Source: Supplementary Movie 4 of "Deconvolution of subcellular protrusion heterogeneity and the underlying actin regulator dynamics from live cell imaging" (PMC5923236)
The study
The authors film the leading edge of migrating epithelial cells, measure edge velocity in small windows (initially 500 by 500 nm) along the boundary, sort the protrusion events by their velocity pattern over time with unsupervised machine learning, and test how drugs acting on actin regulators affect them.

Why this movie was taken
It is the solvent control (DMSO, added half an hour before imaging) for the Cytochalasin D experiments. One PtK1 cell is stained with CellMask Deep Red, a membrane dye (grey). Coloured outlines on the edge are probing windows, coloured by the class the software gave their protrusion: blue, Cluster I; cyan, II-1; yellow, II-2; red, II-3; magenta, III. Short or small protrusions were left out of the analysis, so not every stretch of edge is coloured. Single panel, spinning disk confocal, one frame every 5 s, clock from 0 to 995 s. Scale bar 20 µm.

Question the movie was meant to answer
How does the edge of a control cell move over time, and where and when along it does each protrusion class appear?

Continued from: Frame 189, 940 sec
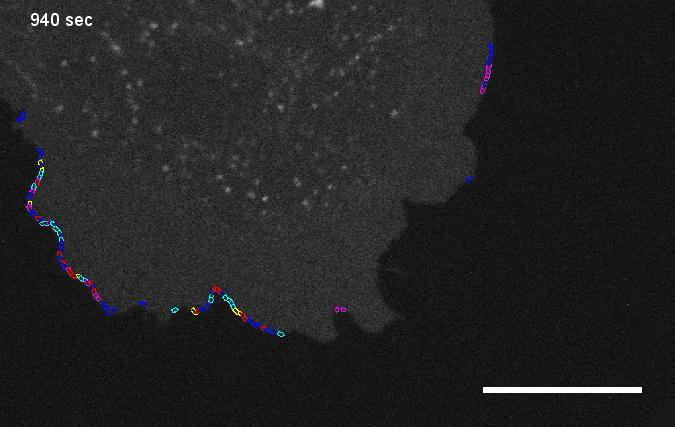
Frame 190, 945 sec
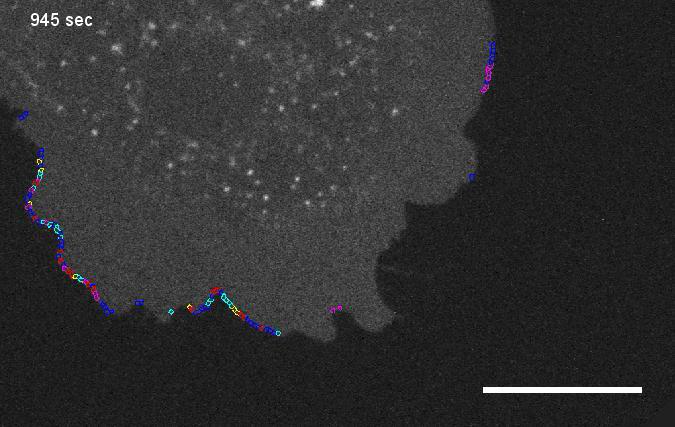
The control cell shows no new protrusion or retraction cycle in these 5 s; it continues its existing ones. The far shoulder with Cluster III and I windows advances by about 0.2–0.3 µm, near the measurement limit but consistent with its earlier rate, so actin assembly there probably still outpaces retrograde flow. At the collapsed corner, the inner edge of the bay draws back by a similar amount, which fits its continuing slow withdrawal. The scalloped flank's notch holds its depth, with II-3 windows still at its tip; one step is too short to say whether filling has paused.

Most vesicles stay within about 0.4 µm of where they were, while one or two fade or appear, perhaps by transport or by moving through the confocal plane. None clearly enters the lamella, so its actin network probably still excludes them. The cell and background brighten together, so this is not added membrane.

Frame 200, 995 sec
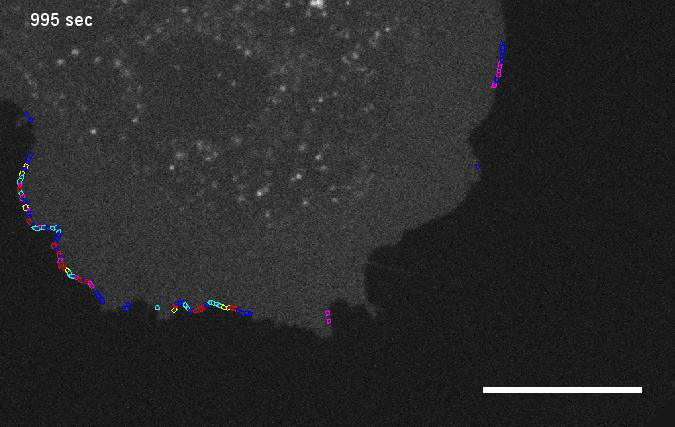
The cell ends the recording still shifting its active edges, with net assembly and withdrawal a few micrometres apart. The far shoulder with Cluster III and I windows gains about 1.1–1.5 µm in 50 s, slower than its earlier 2–3 µm/min, so net actin assembly there is probably easing. The strongest advance is on the underside of the neighbouring lobe, where the step-like bay fills by about 3 µm into a smooth slope. The filling moves along the edge, reaching successive stretches at about 950, 970 and 985 s, which fits sideways spread of assembly, although membrane tension could contribute. Below it, the corner's projection collapses by 2–3 µm and the bay retreats another 1–1.5 µm.

The scalloped flank's notch nearly vanishes: its tip fills by 1–2 µm while the former Cluster I front draws back about 1 µm and the ragged bulge on the notch's other side loses up to 1.5 µm, so all three movements flatten it. The outer side gains 1–2 µm, sharpening its step, as the bay above withdraws by about 1 µm. Even without drug, then, protrusions are local and transient, with all five classes intermingled.

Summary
This PtK1 cell moves its edge by local competition: actin assembly, probably Arp2/3-driven, pushes the membrane out, while retrograde flow, contraction and membrane tension pull it back. Actin and adhesions are unlabelled, so those causes are inferred.

From 0 to 300 s, a broad lobe advances at about 2 µm/min (its far shoulder near 3 µm/min until about 190 s), while the scalloped flank loses ground. The blunt tip collapses at 280–380 s, leaving strands that resemble retraction fibres. The lobe loses coordination by 380 s and retreats by 495 s; by 765 s part of its front lies over 15 µm behind its earlier extent. Meanwhile its former base and the scalloped flank push out, filling bays at 495–600 s and forming a main front by 765 s. That front partly stalls and withdraws after 875 s. The former lobe's far shoulder stops retracting at about 720–760 s and regains about 7 µm by 995 s, while the corner below still collapses. Vesicles remain in the cell body, so most change occurs in the lamella.

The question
The movie answers this partly. It clearly shows where and when protrusions occur: control edge movement is local, transient and asynchronous. Cluster III appears first, at 240 s; I follows at 265 s, II-2 and II-1 by 290 s, and II-3 at 395 s. From 495 s, and especially at 765 and 995 s, all five intermingle within micrometres on the scalloped flank, with Cluster I the most common. Cluster III and I mark the restarting far shoulder from 715–725 s.

Velocity patterns are harder to see. The clearest acceleration is on that shoulder: from near standstill before 760 s to 2–3 µm/min after 800 s, then a plateau. It is shared by Cluster I and III windows, so it does not separate the classes by eye. Elsewhere Cluster III speeds up modestly at 340–380 s, only in part at 640–660 s, and is near-steady at 540–600 s. Labels slide along the edge. The early lobe was never classified, probably because its onset preceded filming; in this group's later analysis, events are aligned to protrusion onset (PMC11538677). There is no drug comparison here. In that later work on PtK1 cells, CK666 and Cytochalasin D each reduced the accelerating class.

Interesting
The leading edge switches sides. As the lobe fails, the flank advances (495–765 s), perhaps through shared membrane tension or limited actin regulators. The switch is clear; coupling is uncertain, because the shoulder and flank later advance together. Correlating opposing edges across many cells, with tension probes or local Rac photoactivation, would test it.

Retraction makes rounded bays between thin strands (300–380 and 495–995 s). Knobs hold for tens of seconds, then collapse, as at 630–660 s, and the strands stay nearly fixed to the substrate while the sheet recedes. Adhesions probably pin them while tension curves the free edge. I am fairly confident of the pattern, less of the cause. Paxillin imaging, myosin inhibition and micropatterned adhesion sites would test it.

A hole seems to open in the lamella. A faint pit inside the scalloped edge at 0 s darkens to nearly substrate level by 140 s, widens to about 2 µm by 250 s, moves inward by about 4–5 µm by 300 s and about 8 µm by 370 s, and opens into a bay at about 380 s. That it empties and then joins the outside makes a perforation more likely than a vacuole. Its inward drift before the tip collapsed, roughly 0.8 µm/min, lies within lamellum flow speeds measured in other cells (0.05–2.5 µm/min, PMC2535565), so it may ride on retrograde flow. A fluid-phase dye, z-stacks and actin speckle imaging would test this.

